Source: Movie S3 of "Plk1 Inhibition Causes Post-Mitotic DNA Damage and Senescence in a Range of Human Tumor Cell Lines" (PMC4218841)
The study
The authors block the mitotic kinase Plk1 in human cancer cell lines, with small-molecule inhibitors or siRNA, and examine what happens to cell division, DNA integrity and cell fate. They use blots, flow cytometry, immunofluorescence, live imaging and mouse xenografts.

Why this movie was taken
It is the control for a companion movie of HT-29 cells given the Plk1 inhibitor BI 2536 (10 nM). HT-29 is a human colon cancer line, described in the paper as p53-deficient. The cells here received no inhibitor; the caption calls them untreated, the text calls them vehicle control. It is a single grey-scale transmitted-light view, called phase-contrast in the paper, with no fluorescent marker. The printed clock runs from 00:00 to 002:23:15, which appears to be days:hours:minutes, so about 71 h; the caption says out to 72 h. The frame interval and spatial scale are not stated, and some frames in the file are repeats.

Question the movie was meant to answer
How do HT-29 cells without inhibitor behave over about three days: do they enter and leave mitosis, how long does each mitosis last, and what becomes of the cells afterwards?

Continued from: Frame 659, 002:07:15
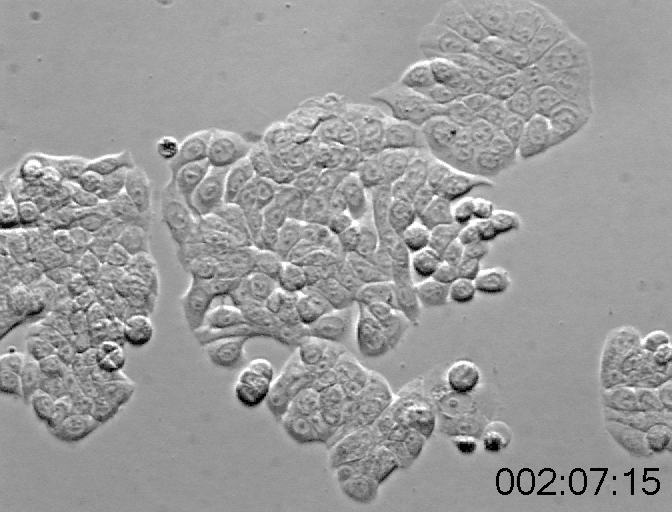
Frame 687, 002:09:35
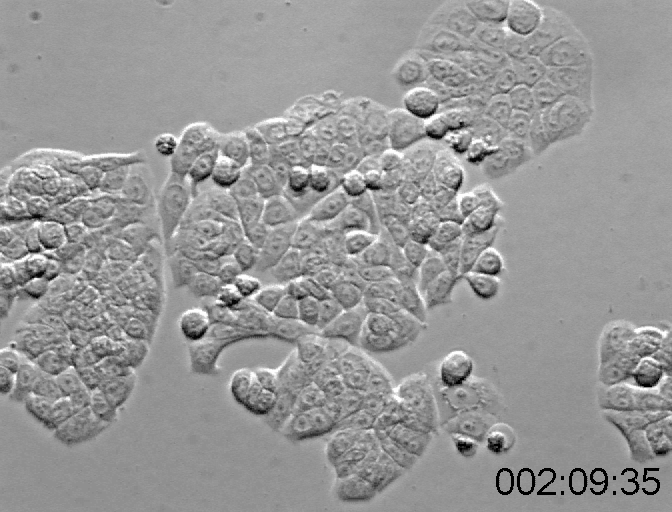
Untreated HT-29 cells enter a dense burst of prompt mitoses across the left, central and upper-right islands. On the central patch's upper left flank, a nucleated flat cell is a ball by 07:45, two cells by 08:25 and flattened by 08:45, so rounding to cleavage takes under about 70 minutes. A marginal cell of the upper-right island becomes two by 08:05 and flattens by 08:25. Where this island meets the patch, another ball cleaves by 08:45, and new neighbours round or bleb by 09:35.

A cleft opens beside two balls in the patch by 08:45, then largely closes by 09:35 while round pairs remain. Closure need not await full daughter respreading; neighbours probably spread or pull inward.

The left island's cross-furrowed ball breaks into small bodies that merge into the sheet by 08:45. Their number is uncertain, leaving multipolar division possible. The multilobed junction clump flattens against the lowest cluster as about three outlined cells, arguing against death. The compact group's ball remains whole, over six hours after rounding, further weakening the normal-mitosis reading.

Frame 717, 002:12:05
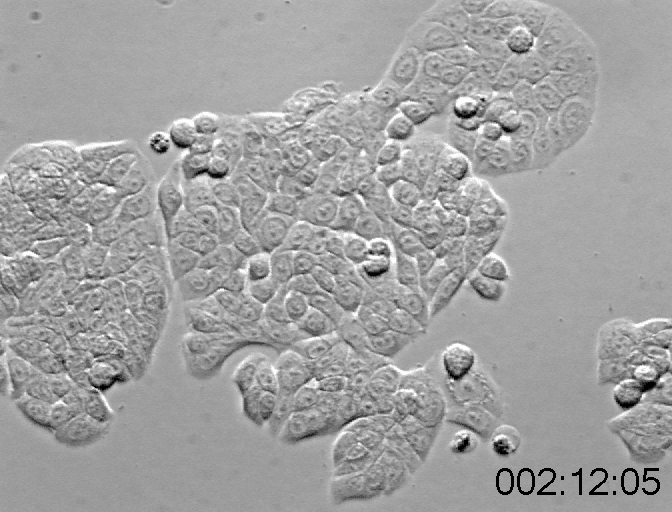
Untreated HT-29 cells finish the burst, and most daughters rejoin epithelium within about two hours. At the junction of the central patch and upper-right island, the rounded cells bleb by 10:05 and form a chain of small round bodies by 10:25. Several show nuclei by 11:15, and by 12:05 they help rebuild the upper link, leaving a bay below. Late-mitotic blebbing, then spreading, fits this sequence better than death.

The ball at the patch's lower-left edge blebs by 10:05, is a pair by 10:25 and flattens into the margin. Inside the patch, a cell at most plump at 11:15 is a ball at 11:45 and furrowed at 12:05, so rounding to cleavage takes under about 50 minutes even in crowded epithelium. Intact Plk1 probably permits this speed.

The upper-right island starts more divisions beside the bay, while the left island smooths into dense sheet. The compact group's ball is still whole more than nine hours after rounding, so a normal mitosis is now very unlikely; a loosely attached interphase cell or mitotic arrest remains possible.

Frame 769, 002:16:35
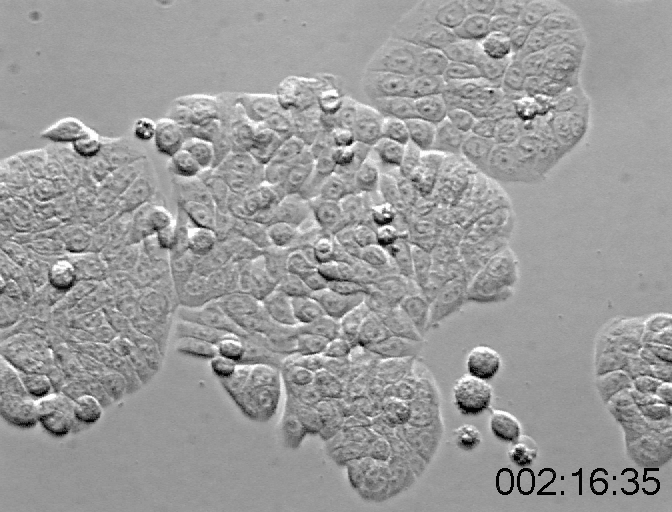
Untreated HT-29 cells divide in another dense burst, and the rebuilt epithelium joins neighbouring islands. A spindle-shaped cell between the left island and central patch is still elongated at 15:15, becomes a ball, and is two small round bodies by 15:55, so rounding and cleavage took under 40 minutes. Its daughters are respreading between the islands at 16:35. Where the patch meets the lowest cluster, two cells are balls by about 13:55 and the four round bodies at 14:25 are their daughters, flattening by about 15:05. The vigorous blebbing there at 15:15 belongs to a second set, since another cell, round by 14:45, is then cleaving. Nearly all have settled into sheet by 16:35, favouring late-mitotic blebbing over death. The upper-right island's marginal pairs also flatten, and its bay against the patch closes by about 15:55, probably through daughter spreading and renewed adhesion.

The compact group behaves differently. Its old ball is still whole more than 13 hours after rounding, and from about 14:35 its flat neighbours retract into a second, larger ball and a tethered oval. Shared loss of substrate adhesion could explain all of them, although either newcomer could be mitotic. A left-island ball also stays whole from about 14:25 to 16:35, so prompt division is not universal.

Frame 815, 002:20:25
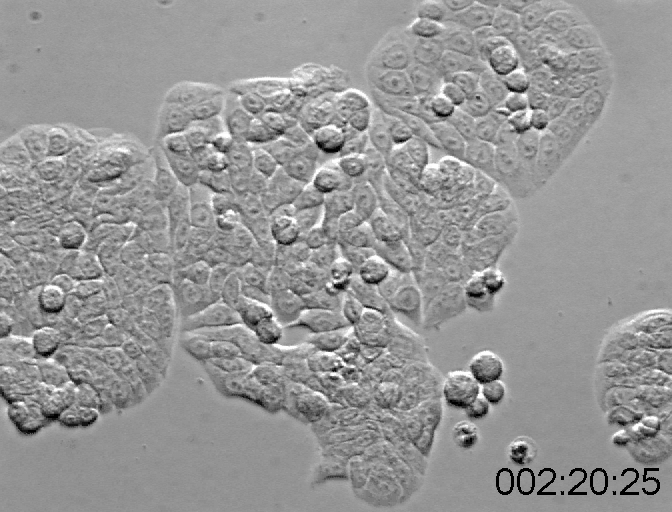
Untreated HT-29 cells still divide promptly on the third day, in waves that briefly open the sheets. In the upper-right island, a ball shows a central bar at 17:15, probably a metaphase plate or early furrow. Small bodies replace it and a neighbour by 18:35, and the sheet is flat by 19:15; new balls there at 19:45 are pairs at 20:25. Inside the central patch, a cell flat at 17:55 is a ball beside a small gap at 18:35, two-lobed at 19:15 and reabsorbed by 19:45. The patch has also sealed the slit along the lowest cluster, but a new gap opens beside round bodies at 20:25, so mitotic retraction or general tension could be pulling there.

In the compact group, the tethered oval rounds up by about 17:25 and is two similar small bodies by 17:55, so it probably divided, against my earlier preference for simple adhesion loss. They remain round at 20:25, possibly from poor attachment. The old ball stays whole beyond 17 hours, the second, larger ball for almost six, and the left-island ball also persists from 14:25. Cells with no inhibitor can therefore round up for hours without visibly dividing.

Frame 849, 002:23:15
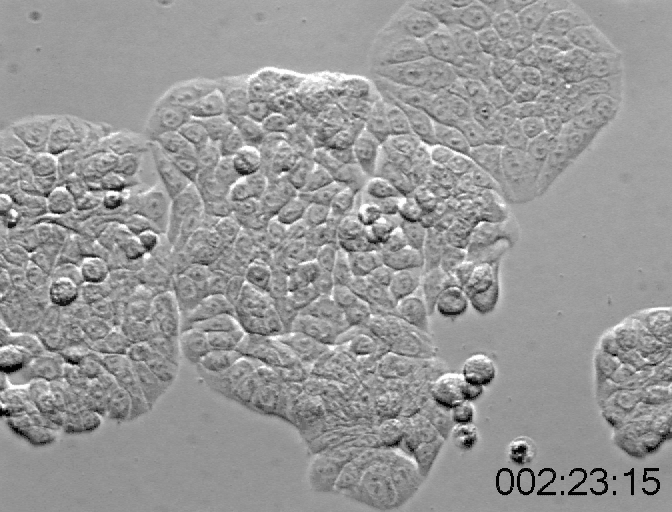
Untreated HT-29 cells end the recording still dividing and rebuilding epithelium, with no general arrest. In the upper-right island, the textured ball blebs by 20:55, is a pair by 21:15 and joins smooth, nucleated sheet by 21:55; the ball near the top of the central patch follows the same course. This fits intact Plk1-dependent spindle assembly and cytokinesis. The slit beside the lowest cluster closes as a round pair there flattens. Another gap opens by 22:45 above newly rounded cells and mostly narrows by 23:15, before they respread, so neighbours probably help close it.

The right islet's lower edge retracts into plump, rounded cells, whose fate remains open. The right-edge cluster's blebbing cells settle into compact sheet, favouring division or recovery over widespread death.

The compact group's old ball stays whole over 20 hours after rounding, and its larger neighbour for more than eight; the two small daughters beside them also remain round. The left-island ball has been whole for almost nine hours. These exceptions contrast with the many cells that cleave within 30-70 minutes of rounding, whose divisions, with spreading, raised the cell-covered share of the field from about 13% to about 60%.

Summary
HT-29 cells grow as adhesive epithelial islands. To divide, a cell retracts from its neighbours, rounds up, loses its nuclear outline, often blebs while cleaving, then respreads and rejoins the sheet. Active Plk1 presumably supports spindle assembly and cleavage, but no molecule is visible here.

At 00:00 the culture is a few sparse clusters. The first clear divisions come at 01:50-02:40, and clustered bursts recur, notably around 11:00-12:30, 22:00, 001:13:00-001:14:40, 002:08:00-002:10:00 and 002:15:00-002:16:35. The upper-right island grows from about four nuclei at 00:00 to about twelve at 23:50 and is a crowded sheet by 002:23:15. Cells cover about 13% of the field at the start and about 60% at the end.

Islands also loosen, tear and reseal. The central patch opens at 001:02:40 and again at 001:14:20, yet mostly closes within hours. By 002:23:15 the left island, central patch, lowest cluster and upper-right island touch or have merged. Clear cell death is rare; the best candidate is the cell shed from the compact group around 001:06:00, whose remains later swell into a clear sphere. A few balls persist for many hours without dividing.

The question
Partly, though the main outcome is clear. Untreated HT-29 cells enter and leave mitosis throughout the 71 h, and most traceable daughters flatten, show nuclei and rejoin epithelium within about one to three hours. Good sequences are 00:50-05:00, 16:30-18:40, 001:10:25-001:12:05, 001:16:40-001:17:30 and 002:07:15-002:08:45.

In the upper-right island, where cells are clearest, rounding to cleavage is mostly 30-40 minutes, ranging from about 20 to 75, read at 10-minute steps; elsewhere some cells take 80-100 minutes. These times rest on shape alone; without a chromosome marker, nuclear envelope breakdown, anaphase and segregation errors cannot be timed. Crowding hides many late divisions, so rates of death or failed cytokinesis cannot be measured. Any Plk1 effect requires the BI 2536 movie; there the covered area starts at the same 13% but is only about 18% at the end.

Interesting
Mitotic rounding often coincides with tears (001:01:00 in the upper-right island, 001:10:25, 002:06:15). Dividing cells may locally weaken cohesion, as some fly epithelia do by lowering E-cadherin during rounding (PMC7132200), but other tears began before any ball appeared (central patch, from 001:01:00 and at 002:01:45). I am moderately confident of the association, less of its cause. Imaging E-cadherin, myosin and histone together, with laser cuts or CDK1 blockade, could test it.

Neighbours often divide together: the small island below the left one rounds all four cells by 11:10, and all have cleaved by 12:30. I am confident of the timing; shared ancestry is a guess, which lineage tracking with a cell-cycle reporter would test. Such clustered mitoses, with slow respreading of daughters, account for part of the islands' reversible loosening, as in the left island before it recoheres by 17:30.

A few balls stay whole for hours; the compact group's oldest lasts from about 002:02:35 to the end, over 20 h, a larger neighbour for more than 8 h and a left-island ball for almost 9 h. They could be arrested, poorly attached or dying. I am confident that they did not divide normally, but unsure of their state. Histone-H2B imaging, cyclin B1 and a caspase reporter would separate these, and show whether rounding alone overcounts mitotic arrest.

